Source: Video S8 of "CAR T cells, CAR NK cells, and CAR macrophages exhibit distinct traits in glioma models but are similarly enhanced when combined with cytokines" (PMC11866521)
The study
The authors compare mouse and human T cells, NK cells and macrophages carrying the same chimeric antigen receptor (CAR), built on the receptor NKG2D and delivered as mRNA by electroporation, against glioblastoma in culture and in mice.

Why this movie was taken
It is one of a set of live co-cultures of macrophages with tumour cells. This one is the mock condition, without CAR mRNA; the companion movies show macrophages with the full CAR, macrophages with a CAR lacking its intracellular CD3ζ signalling domain, and tumour cells alone. Mouse bone marrow-derived macrophages carry ZsGreen mRNA (green). GL-261 mouse glioma cells express tdTomato (red). Both were seeded together in a 96-well plate, with 10,000 glioma cells per well and two macrophages per glioma cell. Single field, one image every 10 min; the printed clock runs from 00:20 h to 34:10 h. Scale bar 100 µm.

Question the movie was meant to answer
How do glioma cells and macrophages without the CAR behave together over time, and does the area covered by glioma cells change?

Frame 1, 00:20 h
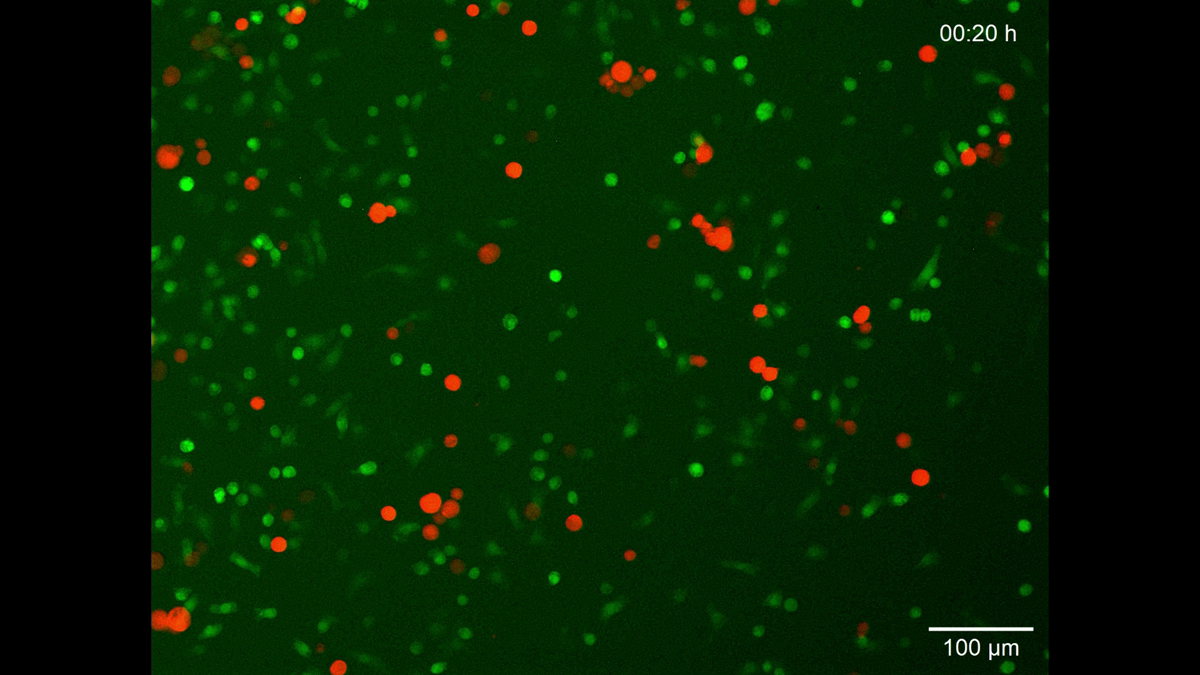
Two cell types share this well: GL-261 glioma cells, which make tdTomato and can adhere, spread and divide, and bone marrow-derived macrophages, which translate ZsGreen from delivered mRNA. Macrophages crawl, probe neighbours and engulf particles or dying cells, but intact tumour cells usually restrain them with "don't eat me" signals such as CD47. An NKG2D-based CAR would bind stress ligands on the glioma cells and, through CD3ζ, could promote attack. These macrophages lack it, so the movie tests how far glioma cells expand alongside macrophages that have only their native receptors.

The co-culture has only just been seeded. Most glioma cells are still round, singly or in small clumps, so they have not yet spread on the plastic and the area they cover is small. Macrophages outnumber them, in line with the two-to-one seeding. Many macrophages are round too, but some are already elongated, so they are probably attaching sooner. ZsGreen varies between macrophages, probably reflecting unequal mRNA uptake or translation as well as cell thickness and focus. A few macrophages touch glioma cells, and in one spot the two signals overlap, but a single frame cannot separate engulfment from cells lying on top of each other.

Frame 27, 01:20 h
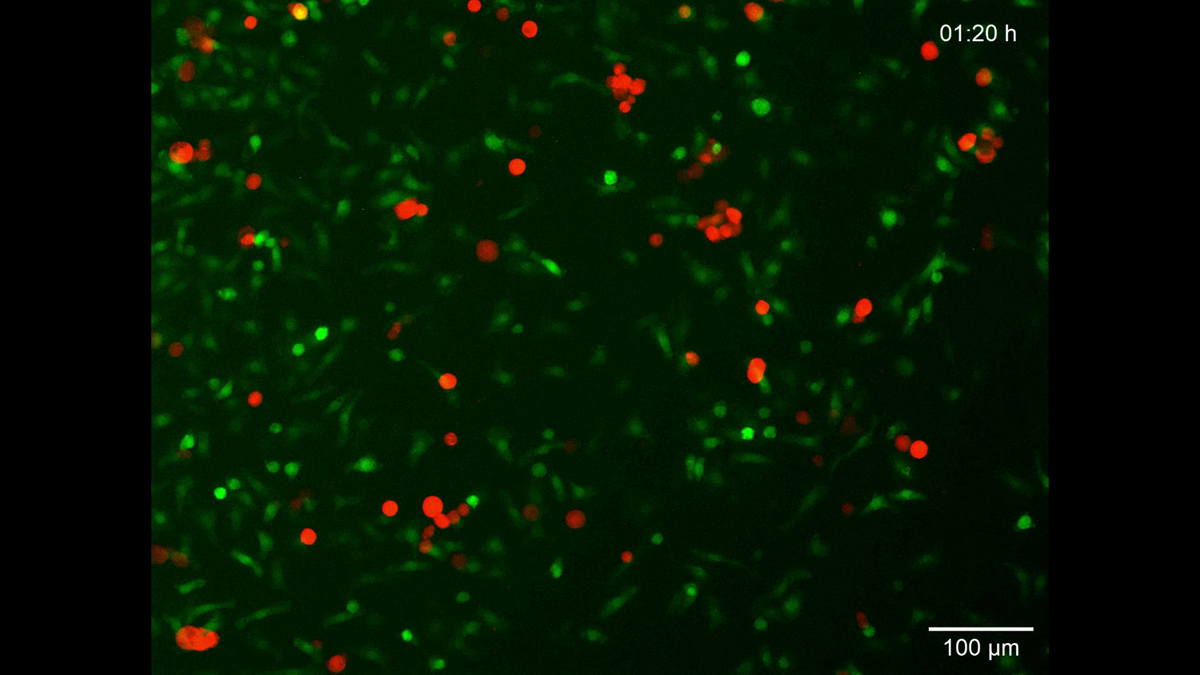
The macrophages are attaching and polarising well ahead of the glioma cells. Within an hour many that were round have flattened into spindles or put out processes, as in the pair of round macrophages toward the right that become elongated late in the interval. This supports the earlier guess that they attach sooner. Underneath, integrins probably grip proteins adsorbed to the plastic while actin polymerisation pushes the edges outward; macrophages generally adhere to plastic readily.

The glioma cells remain round, and their clumps shift and rearrange, one from a ragged chain into a compact rosette, so they hold to each other but seem only weakly anchored below. Their covered area has not clearly grown.

Macrophages now touch more glioma cells, and ZsGreen overlaps tdTomato in several places. Contact or stacking explains this as well as uptake does, and I see no clear engulfment. Because the background also dims, small ZsGreen changes say little about translation.

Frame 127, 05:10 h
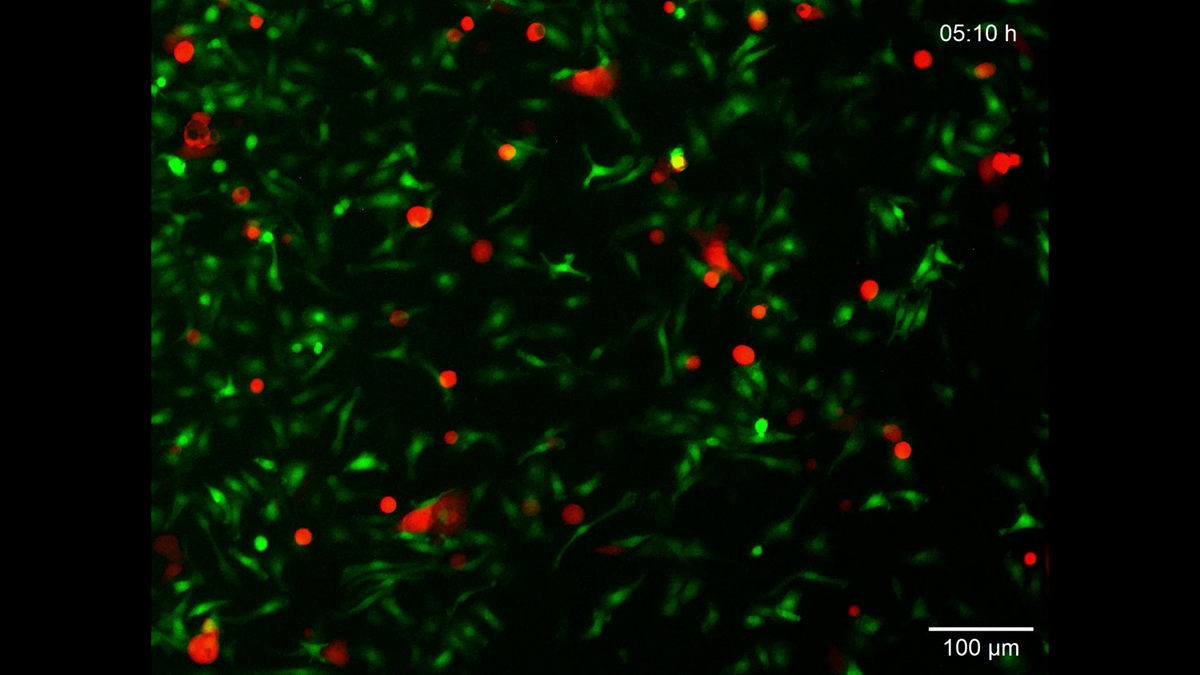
The glioma clumps are now gripping the plastic, which most could not do earlier. Three of them first compact, cell borders blurring into one mass by about 03:00 to 04:00 h, then push out thin, dim skirts and pointed edges. Cell-cell adhesion and actomyosin tension probably drive the compaction, and integrin attachment with actin-driven protrusion the spreading. Glioma area grows locally, through flattening rather than any division I can see. Most single glioma cells remain round, so they may be slower to attach or less healthy.

Most macrophages are now elongated or branched, and they keep reshaping their processes. Many shine brighter although the background has darkened, which suggests continuing ZsGreen translation and maturation, though image scaling could contribute.

Some macrophages stay against single glioma cells for hours. Beside one small group the two signals merge at 04:10 to 04:20 h, come apart by 05:00 h and merge again at 05:10 h. A merger that comes and goes this fast fits tight stacking better than uptake, and the spreading clumps show no sign of being cleared.

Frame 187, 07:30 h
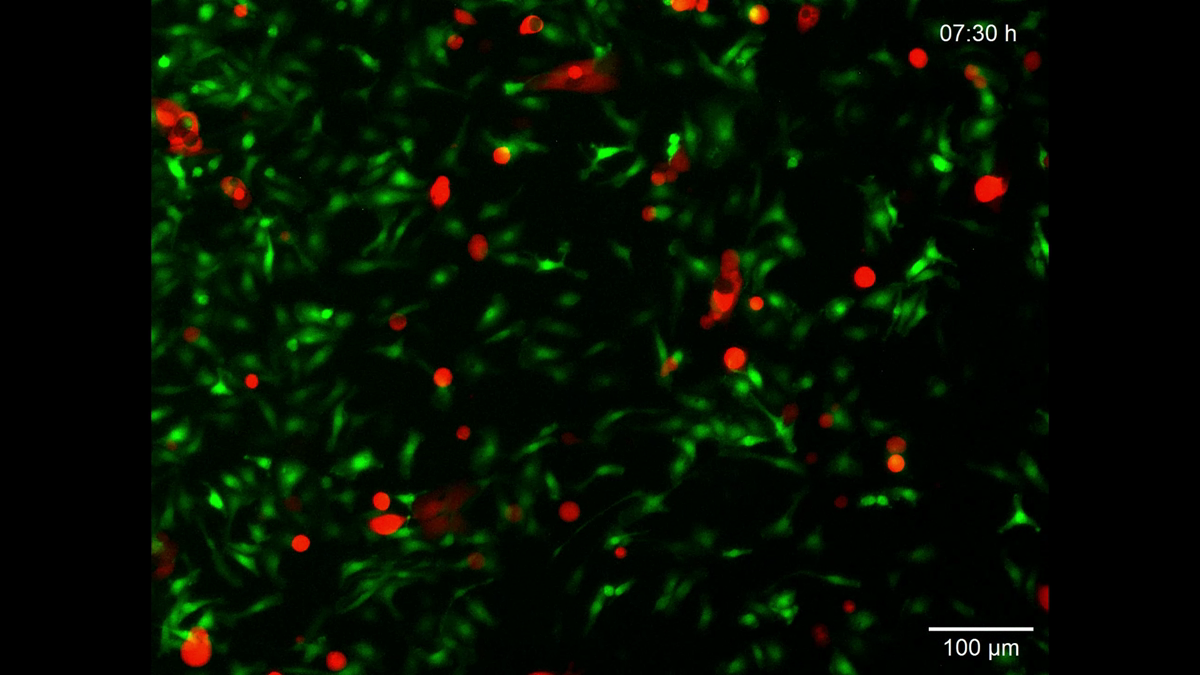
Spreading by the glioma clumps proves uneven and reversible, yet the total area grows. The upper clump flattens into a broad, pointed sheet with one rounded cell still on it. In the lower-left clump, a compact cell pulls away from a neighbour that thins and dims as it spreads, so adhesion to the plastic is probably starting to compete with cell-cell adhesion. The central clump extends a thin sheet until about 07:20 h, then within ten minutes has retracted into a bright, lobed column. Actomyosin contraction after weak adhesions release could explain this, as could stress or early death. Even with that retraction, glioma cells cover about 3.6% of the field, up from 3.1% at 05:10 h, while most single cells stay round.

The merged signal noted earlier beside a small group now looks like stacking, because by 05:30 h bright macrophages sit on either side of an intact glioma cell. A better candidate for uptake lies below the central clump, where a round glioma cell held by an elongated macrophage becomes a smaller, distorted body overlapping it. Engulfment or nibbling is possible, but unproven. Elsewhere macrophages mainly reshape and probe.

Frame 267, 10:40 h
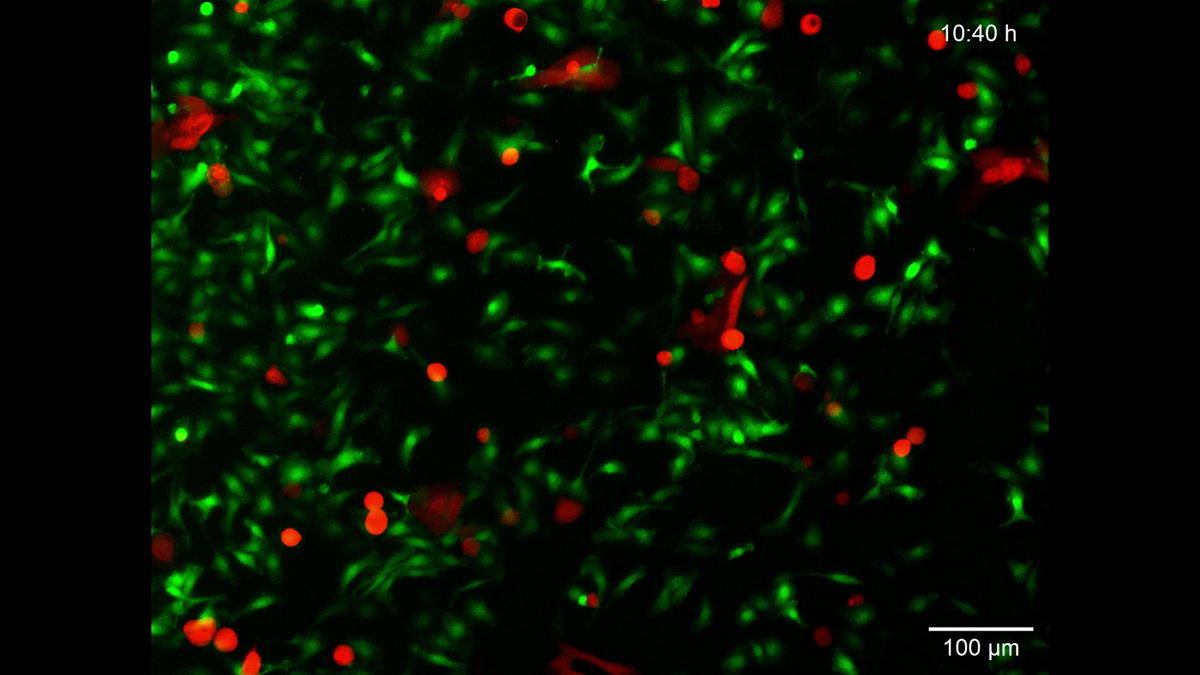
The glioma cells are now converting loose attachment into stable spreading, so their area expands more widely, to about 4.4% of the field. The central clump contracts further at about 08:00 h, then re-extends into a triangular sheet between 08:50 and 09:40 h. Its earlier retraction was therefore recoverable, not death, and its bright straight edge suggests actomyosin tension between adhesions. The upper-right and upper-left clumps and a glioma cell at the lower margin also flatten.

Beside the central clump, one small round glioma cell is knobbly from 07:50 to 08:50 h, rounds again, then loses nearly all its tdTomato between 09:50 and 10:00 h, leaving a dim speck in place. Blebbing followed by such abrupt loss fits apoptosis ending in membrane rupture. I see no macrophage wrapped around it, so spontaneous death is plausible. Knobbliness alone is no proof of death: a round cell just below turns two-lobed and ragged by 09:20 h and is one sphere again by 09:50 h.

The earlier uptake candidate is again a round, tdTomato-bright body at the tip of a macrophage process, which weakens the case for engulfment. In the lower-left corner a round cell about 34 µm across becomes two, about 27 and 24 µm, between 10:10 and 10:20 h. Both are smaller than the original, so division fits better than two stacked cells separating. Macrophages keep reshaping without clearing the spreading clumps.

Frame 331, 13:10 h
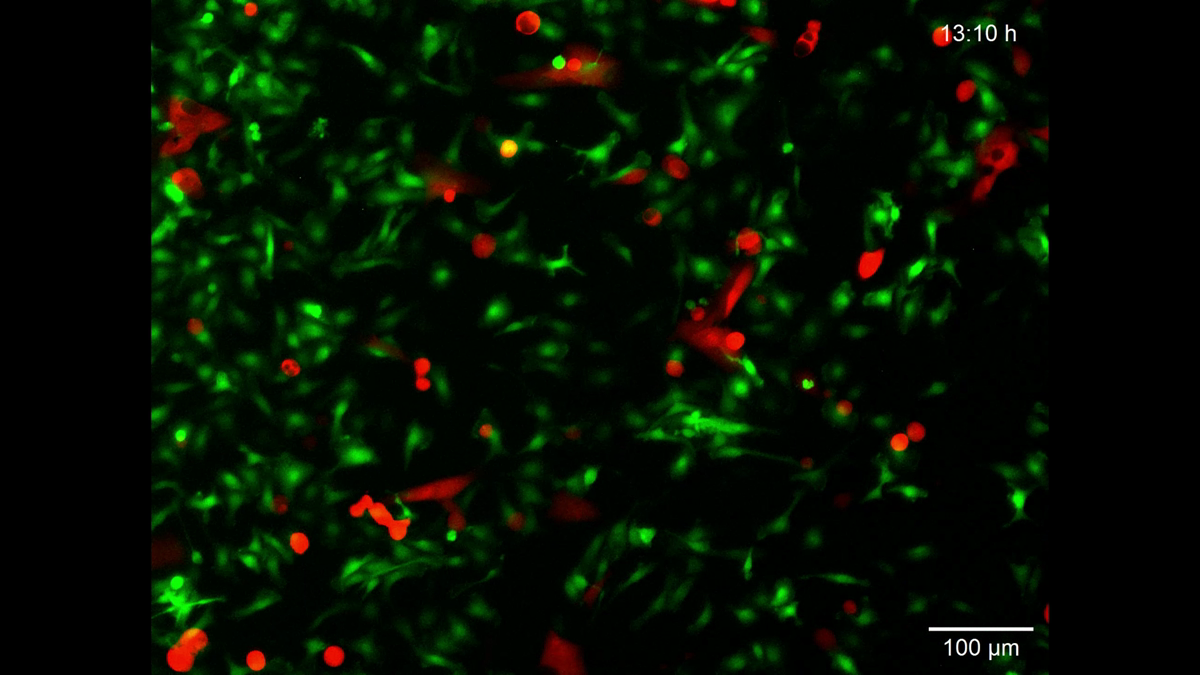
The glioma cells are now probably proliferating as well as spreading, including some that never flattened. Left of centre, a single round cell about 20 µm across at 12:10 h is two compact bodies of about 15 µm by 12:20 h. Halving its volume within ten minutes fits cytokinesis; a second cell emerging from beneath would leave the first at full size. One product turns irregular until 12:50 h and both are compact by 13:00 h. Blebbing is known in spreading, in cytokinesis and in apoptosis alike (PMC6391022), so it is not evidence of death here. My earlier suggestion that round cells may be less healthy therefore does not hold for all of them.

In the lower-left corner, the smaller product of the earlier split becomes ragged from 10:50 h, rounds by 11:50 h and closes against its partner by 12:30 h; the two may overlap, or cytokinesis may have failed. Nearby, a stacked pair looks like three bodies at 11:00 h, is two again by 12:20 h, then lengthens into a lobed chain, so divisions there cannot be counted. Beside it, a broad glioma sheet narrows into a pointed wedge, probably polarising through actomyosin tension and protrusion at one end.

Glioma area gains little while dividing cells stay round. Macrophages contact glioma cells without clearing them. One round glioma cell long beside a macrophage overlaps its ZsGreen abruptly at 12:20 h, which suggests one moving over the other more than gradual uptake.

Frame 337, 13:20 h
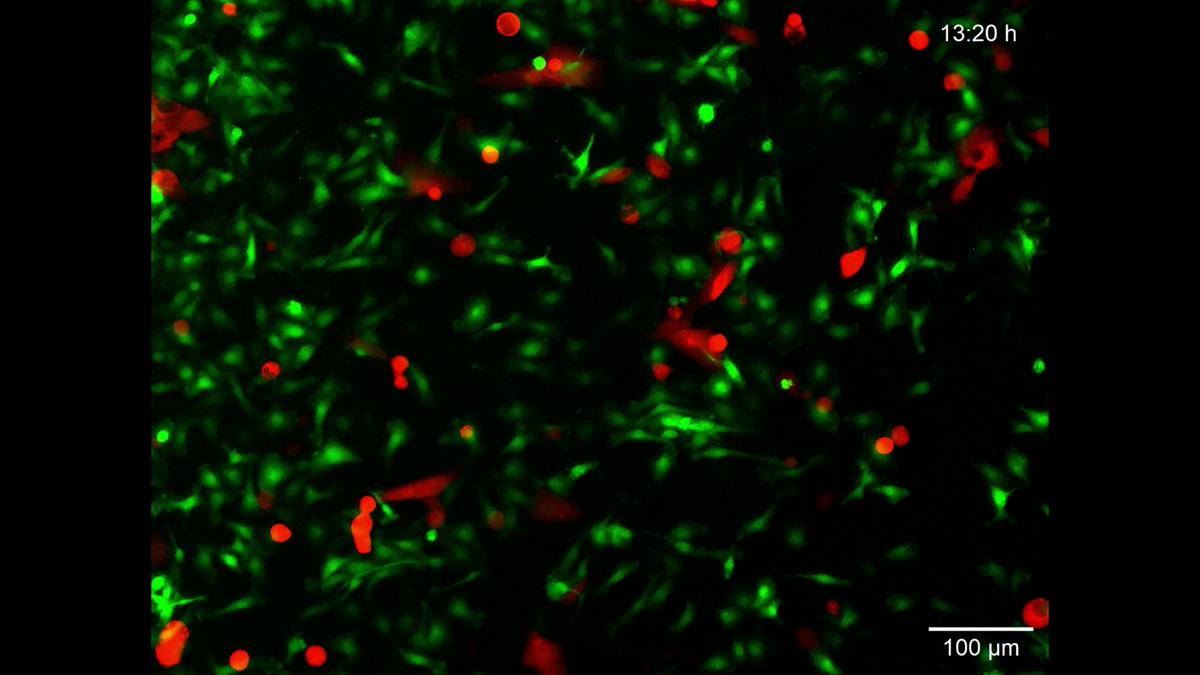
The glioma cells stay loosely anchored but strongly attached to each other, so a clump can change shape within ten minutes. The zigzag chain beside the wedge-shaped cell has folded into a short, compact column, while the lower-left pair, already joined, stays one peanut-shaped mass. Cell-cell adhesion and cortical tension probably pull the chain together, though loosely held cells could also tip or roll. The presumed daughters left of centre remain paired, compact and tdTomato-bright, which still favours division over fragmentation. The spread sheets barely change, so glioma area shows no clear gain; the whole field has shifted about 18 µm, so shared displacement and the cell appearing at the right margin are not migration.

A round glioma cell in the upper part of the field loses much of its ZsGreen overlap while staying intact, favouring a macrophage moving over or under it rather than uptake. Nearby, a macrophage that had been broad and spread is now a bright sphere with short spikes, so it has pulled in its processes and condensed; detachment or early death could explain that. Another macrophage, on the right, lengthens a thin process.

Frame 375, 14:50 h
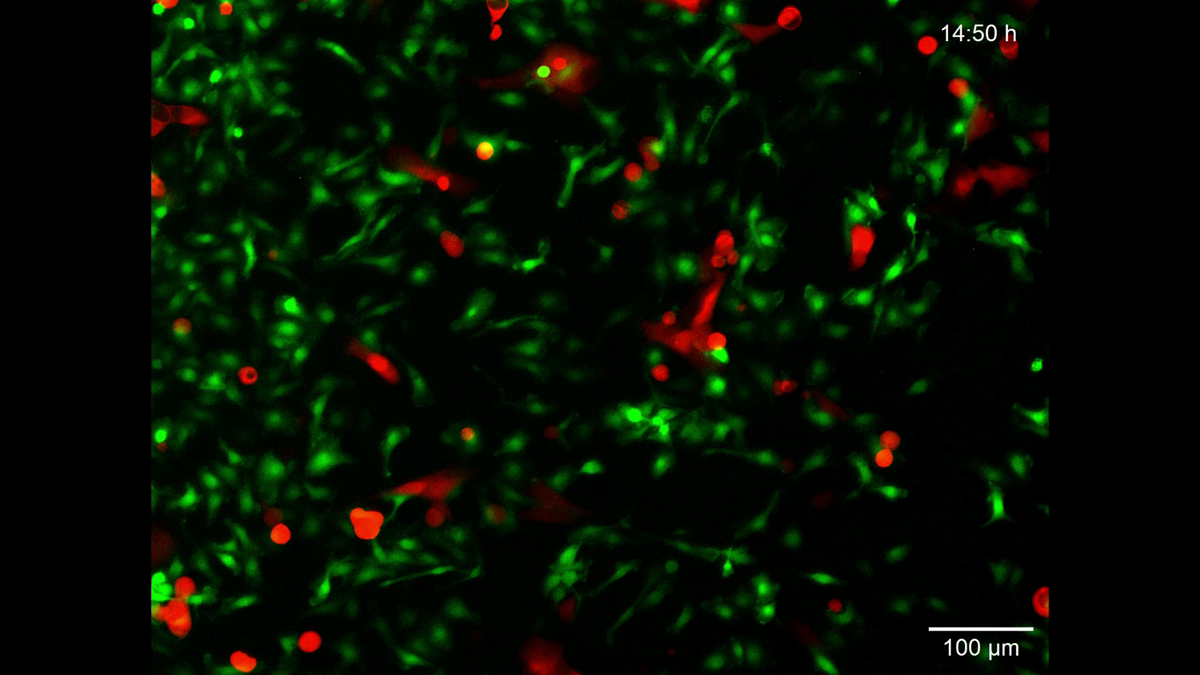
The glioma cells keep switching between rounded and anchored states, so their area redistributes more than it expands. The presumed daughters left of centre merge into one outline by 13:50 h, then lengthen into a flat spindle with a dim tail by 14:50 h. Their halved size still supports a division, but the daughters must then overlap or cytokinesis may have failed. A spindle-shaped glioma cell above the central clump rounds up by 13:50 h and stays round, perhaps for mitosis or through adhesion loss. The lower-left chain compacts into a three-lobed cluster, while the upper-right sheet stretches and separates, showing adhesion and contractility in shifting balance.

Two macrophages die. The bright, spiky sphere in the upper part of the field becomes lobed at 14:20 to 14:30 h and by 14:40 h has lost nearly all its ZsGreen, leaving dim specks. Another, near the lower-left wedge, breaks into pieces from 13:30 h and fades by 14:00 h. Condensation, blebbing and abrupt loss of cytoplasm fit apoptosis ending in membrane rupture.

At the top of the central clump, a round glioma cell loses a thin ZsGreen-bearing rim by about 14:20 h, then becomes several small rounded bodies by 14:50 h while keeping its tdTomato. This could be blebbing or clustered cells separating. Below, a macrophage shortens against another glioma cell without visible engulfment.

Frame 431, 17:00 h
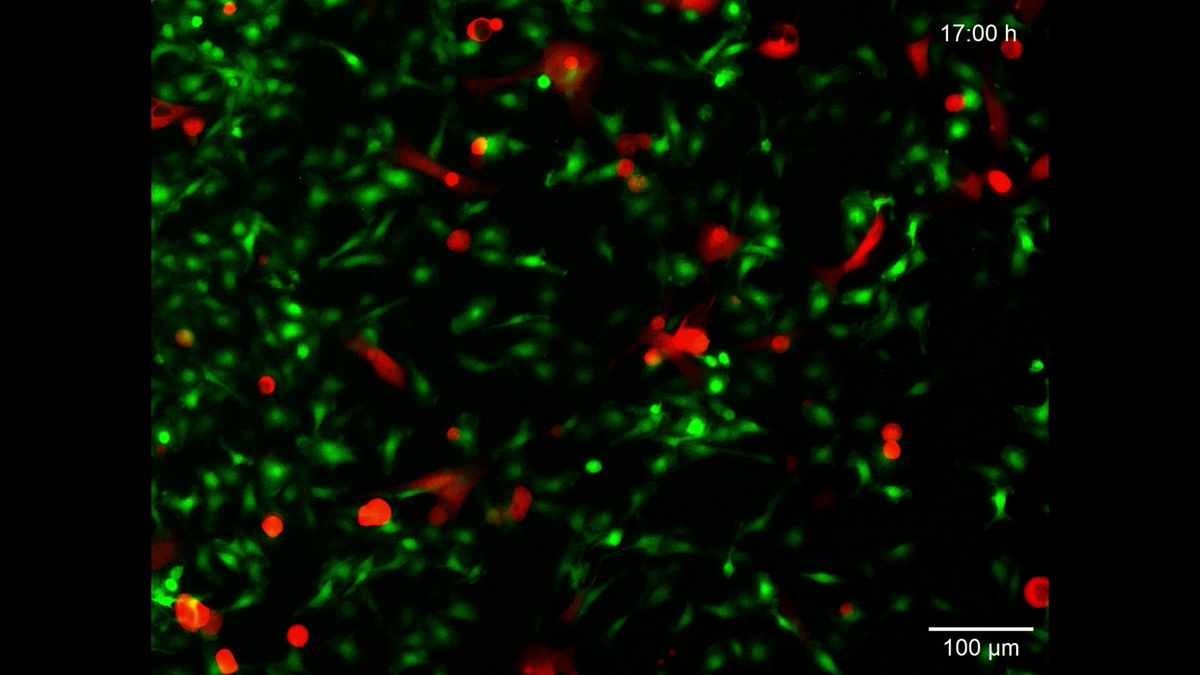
The glioma cells are again pulling apart and re-anchoring, now as individuals leaving a clump, and one upper-right cell probably divides. That cell, part of a spread sheet at 15:20 h, is a sphere about 20 µm across ten minutes later, stays round for almost an hour and is two equal bodies at 16:30 h. This is the usual course of mitotic rounding and cleavage, although by 16:50 h the pair lies within one oval outline, so the daughters overlap or cytokinesis failed.

The small rounded bodies at the top of the central clump close into one compact cell by 15:10 h, which separates by about 15:50 h and flattens; apoptosis there is therefore unlikely. The remaining mass contracts into a bright core with thin radiating processes, as expected if actomyosin tension pulls against anchored tips. To its right, a wedge-shaped glioma cell stretches into a long spindle alongside macrophages, unharmed by hours of contact. A dim, spread cell right of the lower-left wedge becomes compact and bright between 16:40 and 17:00 h, through mitotic rounding or detachment.

Glioma area shows no clear net gain. Bright, rounded macrophages remain below the central clump without engulfing it. Above, a mottled glioma cell gains overlapping ZsGreen by 16:40 h, possibly a dying cell being taken up, though stacking remains possible.

